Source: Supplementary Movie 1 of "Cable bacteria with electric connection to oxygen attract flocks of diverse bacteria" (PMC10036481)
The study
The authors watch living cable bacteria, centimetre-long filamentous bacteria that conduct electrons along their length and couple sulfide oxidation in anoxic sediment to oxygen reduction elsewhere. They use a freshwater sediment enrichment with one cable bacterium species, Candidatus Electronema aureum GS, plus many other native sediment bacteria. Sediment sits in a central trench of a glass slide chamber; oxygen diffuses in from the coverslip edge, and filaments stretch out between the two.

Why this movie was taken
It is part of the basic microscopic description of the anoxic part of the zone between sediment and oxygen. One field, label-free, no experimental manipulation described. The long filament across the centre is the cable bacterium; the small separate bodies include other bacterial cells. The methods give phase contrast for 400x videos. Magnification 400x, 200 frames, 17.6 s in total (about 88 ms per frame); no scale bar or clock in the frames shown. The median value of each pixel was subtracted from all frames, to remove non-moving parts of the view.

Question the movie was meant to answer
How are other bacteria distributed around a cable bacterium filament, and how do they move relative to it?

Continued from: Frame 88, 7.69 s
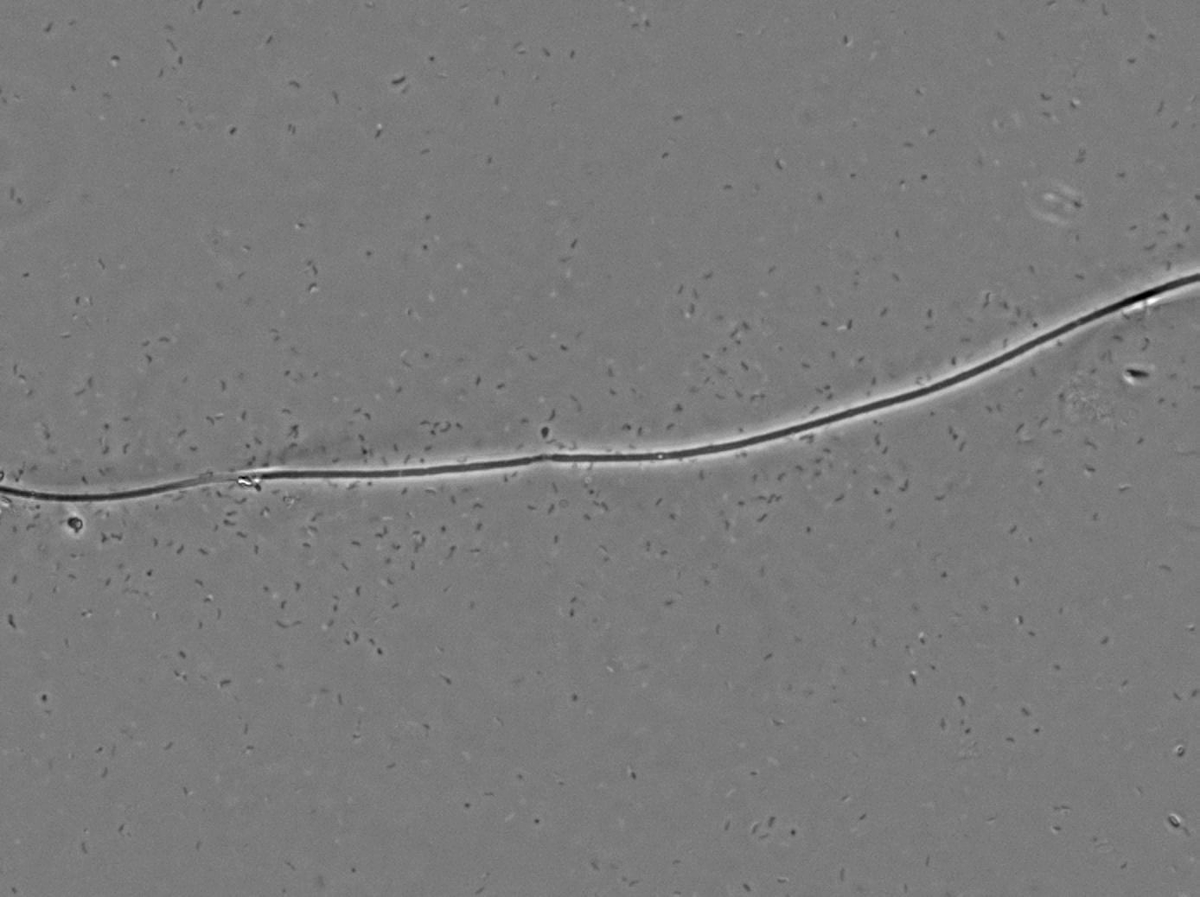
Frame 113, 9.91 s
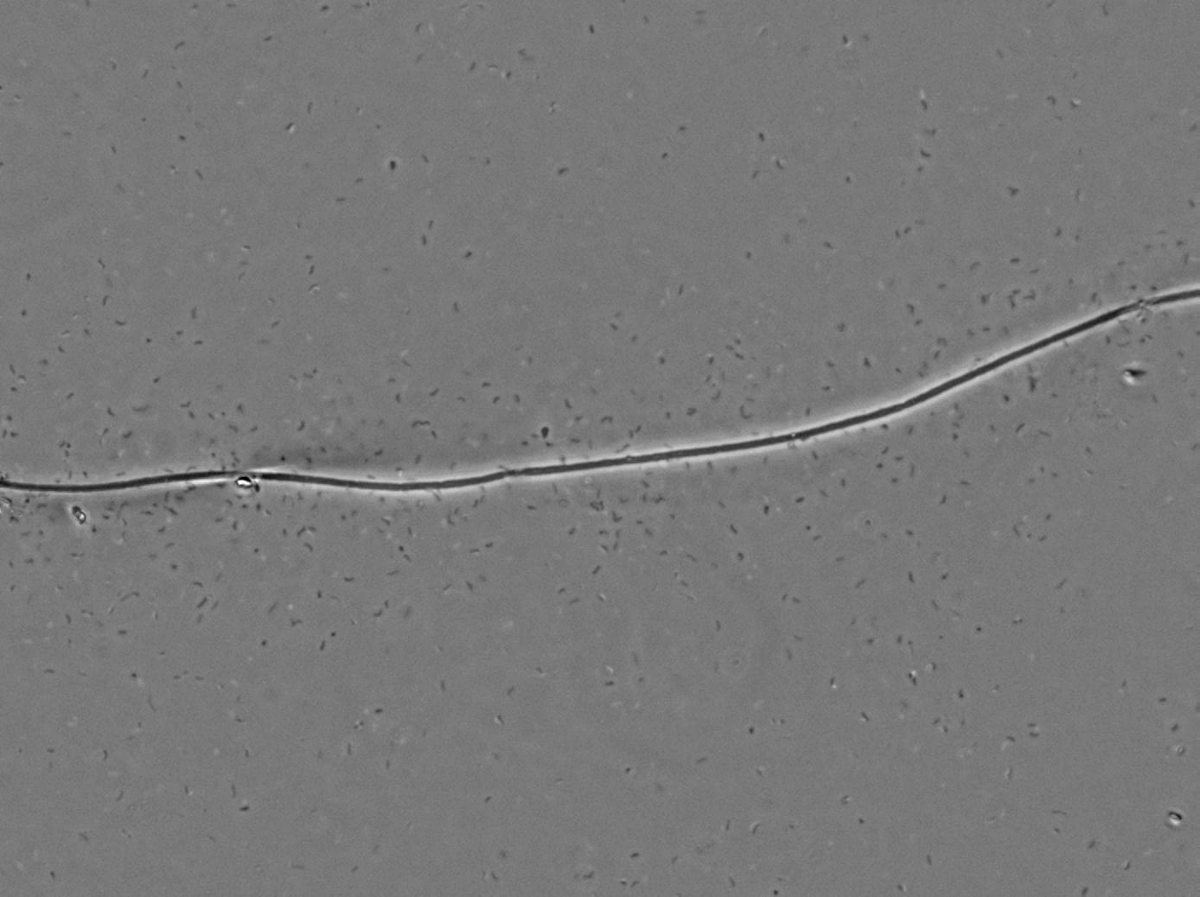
The cable bacterium keeps flexing between its contacts, then slides lengthwise again. The mid-filament kink barely shifts until about 9.2 s, then moves toward the flatter stretch, so gliding probably comes in bursts. Meanwhile a new sag deepens between the kink and the debris on the flatter stretch, while the filament straightens just beyond the kink. A chain moving toward a point of resistance could buckle this way, though rotation of a bent filament could also produce it. By 8.8 s the faded segment at that debris has risen into focus. The steep stretch still crosses its own debris, with a slight angle there, and another faint angle returns farther inward by 9.5 s, suggesting recurring flexible sites.

The tethered-looking rod near the steep stretch repeatedly changes orientation while staying put, unlike the large out-of-focus cell, which moves past and disappears by 8.4 s. The small bacteria still reshuffle on both sides, crowding just off the filament; the dark shadow along the flatter stretch is probably a subtraction trace, not a biofilm.

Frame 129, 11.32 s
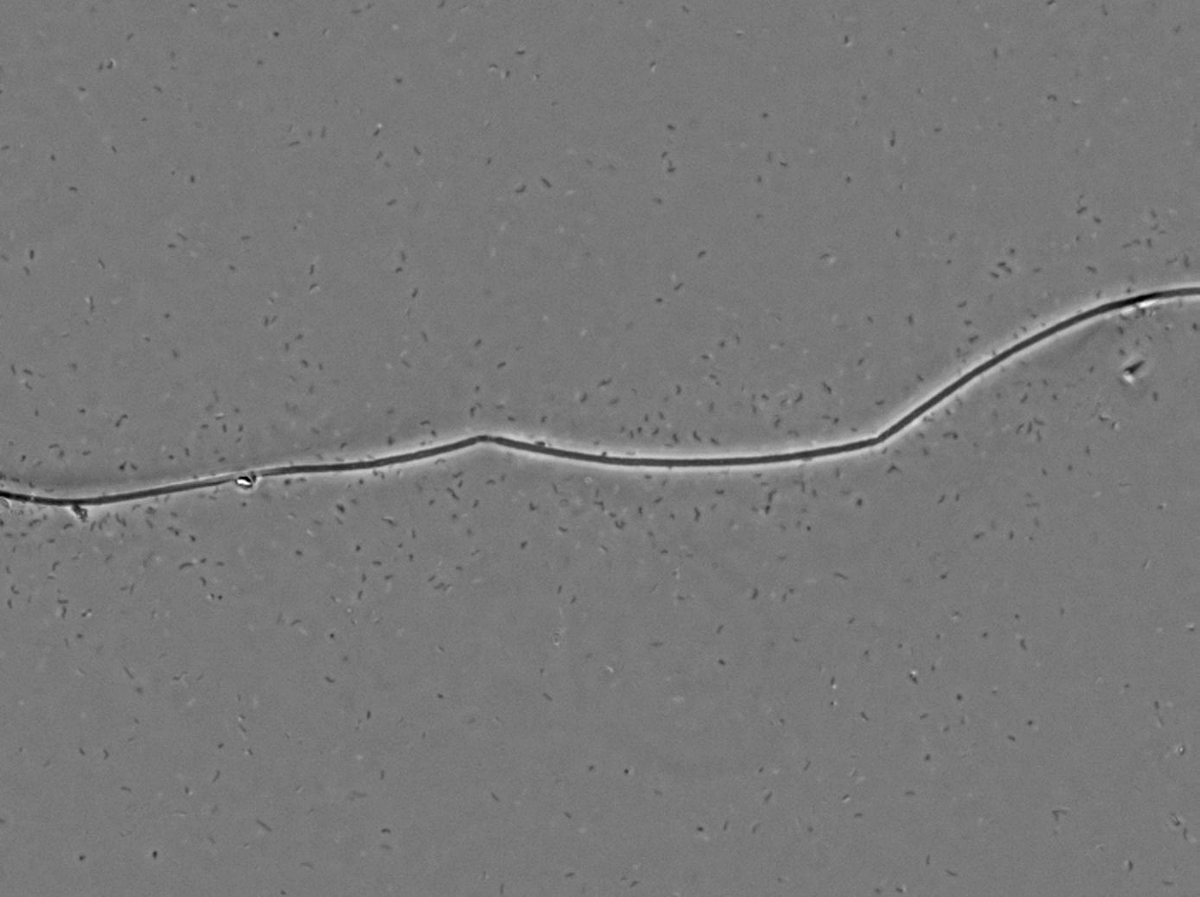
The cable bacterium folds back into a zigzag, probably because it is being pushed lengthwise. The mid-filament kink and the inner bend both sharpen, swinging to opposite sides while their spacing barely changes, which supports persistent flexible sites in the chain. Both also shift toward the flatter stretch. More length appears on the steep side than is lost on the flatter side, so the filament probably enters view faster than it leaves and takes up the excess by folding. Gliding cells beyond the steep end could drive this, although rotation of a bent chain could add to it.

The earlier sag beside the flatter-stretch debris disappears, and the chain's outer end reaches another particle by about 10.9 s. The kink's movement slows by 11.1 s as the adjoining segment meets a particle, which then appears to shift or become hidden; the steep stretch bows outward off its debris.

The small bacteria still flank both sides, and some occupy water vacated near the kink. The tethered-looking rod keeps pivoting, while a large curved cell passes briefly near the flatter end.

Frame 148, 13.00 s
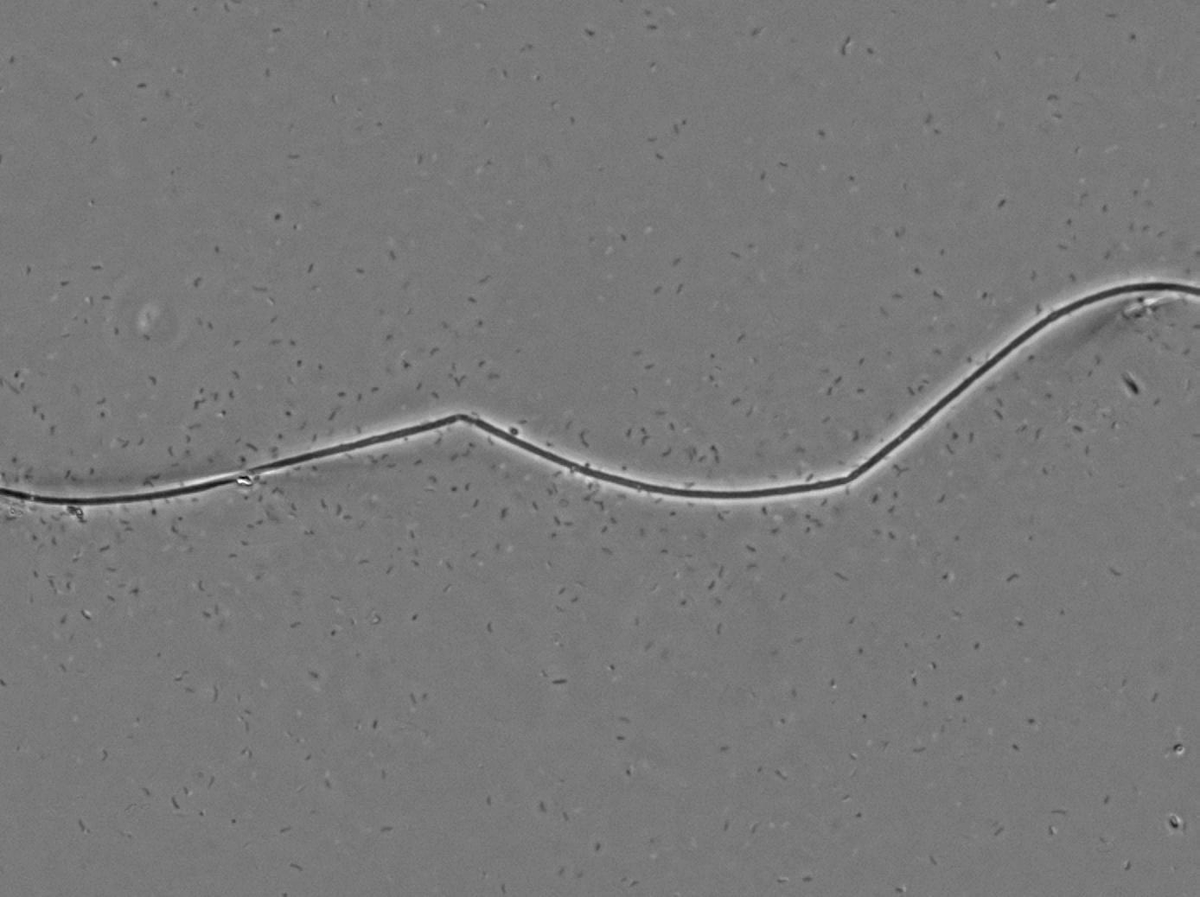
The cable bacterium keeps buckling into a deeper zigzag, probably because it is still being fed in from beyond the steep stretch faster than it leaves at the flatter end. The steep stretch gains more length than the flatter one loses, and the chain now arches over the debris there. The kink rises while the middle sags; the inner bend first rounds off, then sharpens again after about 12.5 s. Bending thus shifts between a broad curve and a hinge-like site, as changing compression or filament rotation could produce.

The particle that had sat still beside the filament until the chain reached it is now carried along at a nearly constant distance from the kink. It has probably stuck to the surface or is being pushed, so it shows contact with the moving chain and says little about attachment by the halo's cells. The small bacteria reshuffle independently: water the filament has left loses more than a third of its cells, while water it moves into more than doubles its crowd. The tethered-looking rod still pivots, and a large out-of-focus cell enters near the flatter end without approaching the filament.

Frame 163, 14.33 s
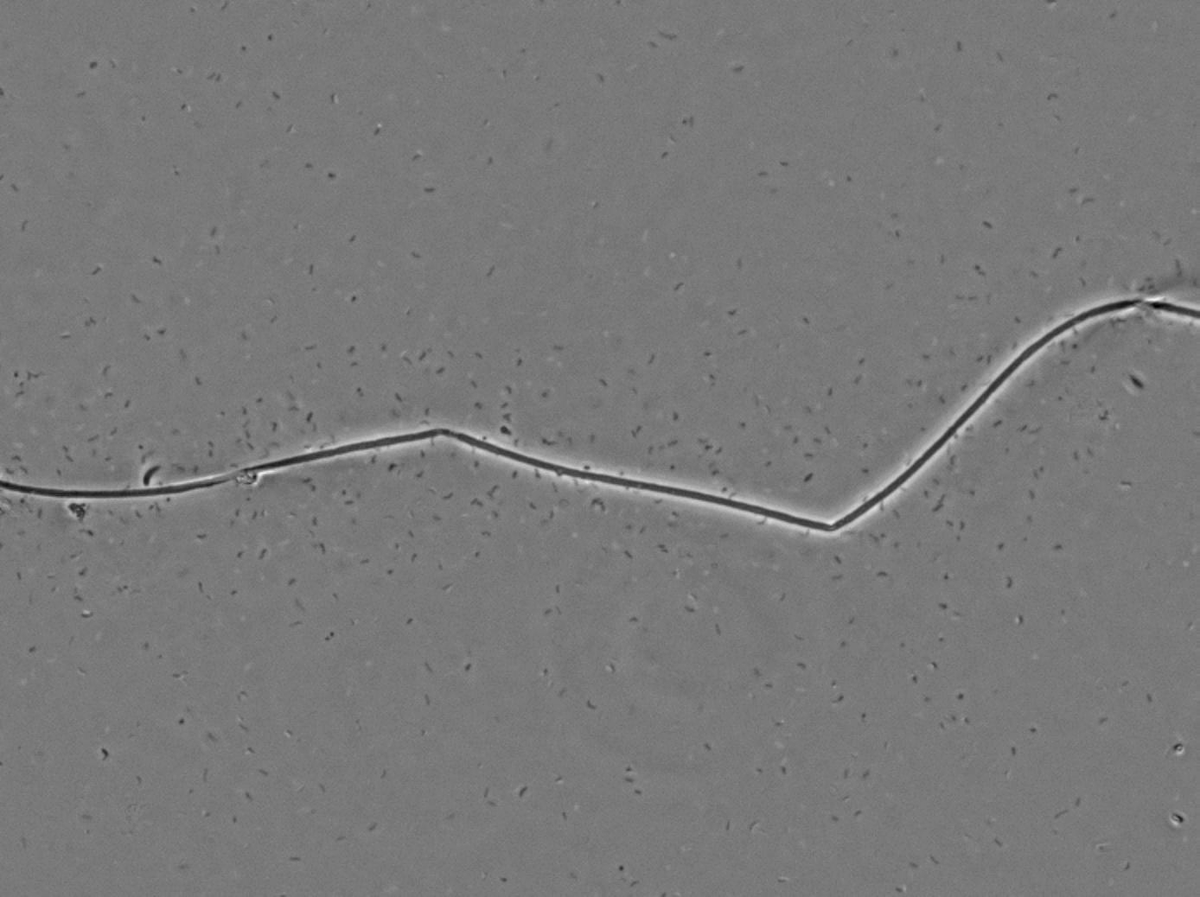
The cable bacterium concentrates its bending at the inner bend, then slips lengthwise again. Until about 13.6 s this bend swings sideways and sharpens while the mid-filament kink barely moves. Afterwards both shift toward the flatter stretch, the sag between them straightens and the kink opens. Their spacing stays nearly constant while length still accumulates on the steep side, so the chain is probably still being fed in from there, with slack gathering at this hinge-like site. The arch settles back onto its debris, which may restrain it; rotation could also contribute.

The particle carried beside the kink is left behind as the filament moves away, so it was only loosely held; the bends' constant spacing remains the evidence for fixed sites.

The large blurred cell, previously judged not to approach, now probably comes into focus at the filament, turns and lingers alongside as a curved rod. The tethered-looking rod keeps pivoting. Small bacteria still reshuffle on both sides. The water above the inner bend, crowded when the filament lay there a few seconds ago, now holds less than half as many cells, so the halo is moving with the filament.

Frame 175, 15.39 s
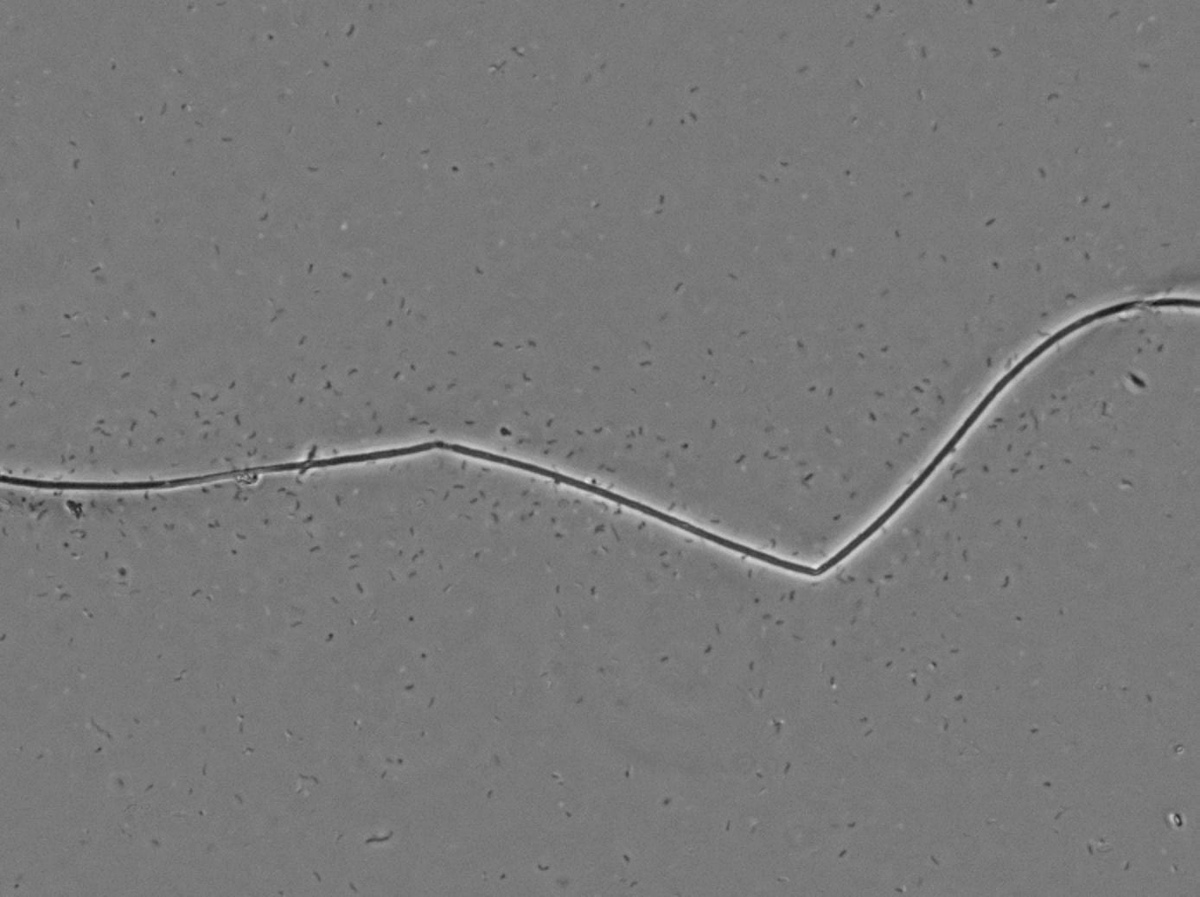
The cable bacterium folds more deeply at its inner bend, which probably takes up filament still being pushed in from beyond the steep stretch. After a brief pause, the bend moves steadily outward from about 14.5 s and sharpens while the steep side gains clearly more length than the flatter side loses. The mid-filament kink drops only slightly, and its spacing from the bend is nearly unchanged. The sag between them straightens by about 14.9 s, so bending becomes concentrated at the hinge-like site instead of spread along the chain. Opposed gliding would explain this, though rotation may contribute.

The curved rod that was lingering at the filament apparently crosses it, then probably reappears at its surface, travels alongside and crosses again. Brief gaps leave its identity uncertain, but this looks like repeated contact by a swimmer, not firm attachment.

Small bacteria keep reshuffling on both sides, and some still occupy water vacated inside the bend, so they are not swept along as a coat. Even so, that water loses roughly a quarter of its cells and the water ahead of the bend nearly doubles its crowd, so the halo recentres on the filament within about a second.

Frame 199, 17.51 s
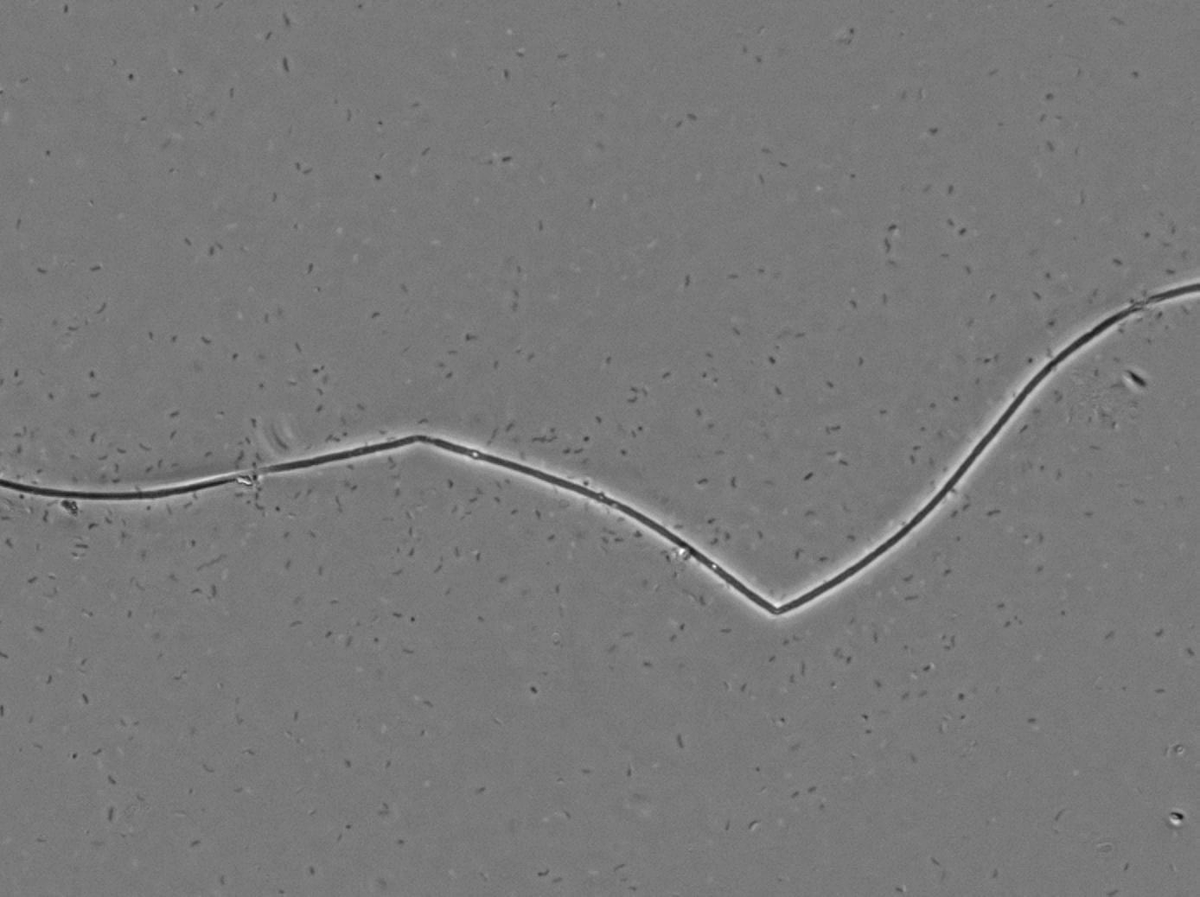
The cable bacterium keeps being fed in from beyond the steep stretch, which again gains more length than the flatter side loses, so the inner bend is driven farther outward. The hinge keeps roughly the same angle while its two arms curve: the kink-to-bend segment arches and the steep arm sags. This revises my last note, because the arms share the bending instead of leaving it all to the hinge. Kink-to-bend spacing is almost unchanged to the end, supporting fixed flexible sites; opposed gliding could be the cause, with rotation possible.

The curved rod apparently crosses the filament by 16.45 s and swims off. A rod of similar size then comes back into focus on that side, meets the filament at about 17.4 s, and a blurred cell lies on the opposite side one frame later. This is probably the same rod returning and crossing again, though focus gaps leave its identity open. A thin, wavy cell, a spirillum or spirochaete, swims past inside the bend at about 16.8 s. A body beside the bend holds its place in the field, so it is probably debris.

Small bacteria still reshuffle on both sides, and the crowd now surrounds the bend's new position, where several times fewer cells swam while the filament was far away. Over 17 s this looks like a loose, constantly renewed crowd that follows the filament with only transient contacts. Such following favours active swimming toward the filament, probably chemotaxis, over chance gathering, but the attractant is not tested here.

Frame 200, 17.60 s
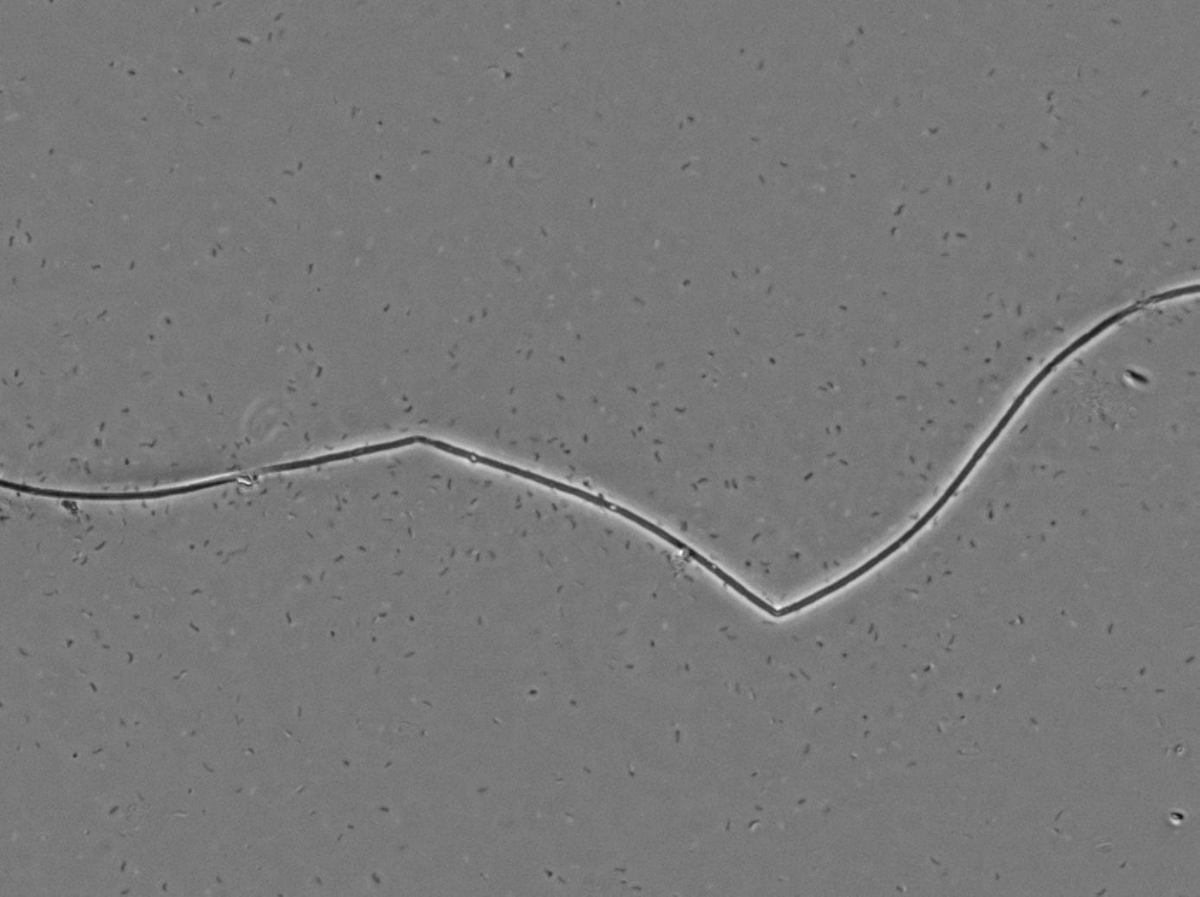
The cable bacterium hardly moves in this last 88 ms: its inner bend creeps outward very slightly, with kink and bend still the same distance apart. That fits the slow end of the feeding-in described before, but one frame interval cannot show whether the push has stopped.

The small bacteria are on a much faster clock. Many cells beside the filament can no longer be matched to their previous positions, while a few rods farther away barely shift, so the population probably mixes fast swimmers with slow or stuck cells. The crowd on both sides nonetheless looks the same, which supports a halo maintained by constant exchange rather than attachment. Turnover this fast explains how the cells keep their halo centred on a filament that moves more slowly.

The blurred cell near the flatter end changes outline but stays out of focus, so its identity as the returning curved rod remains unproven.

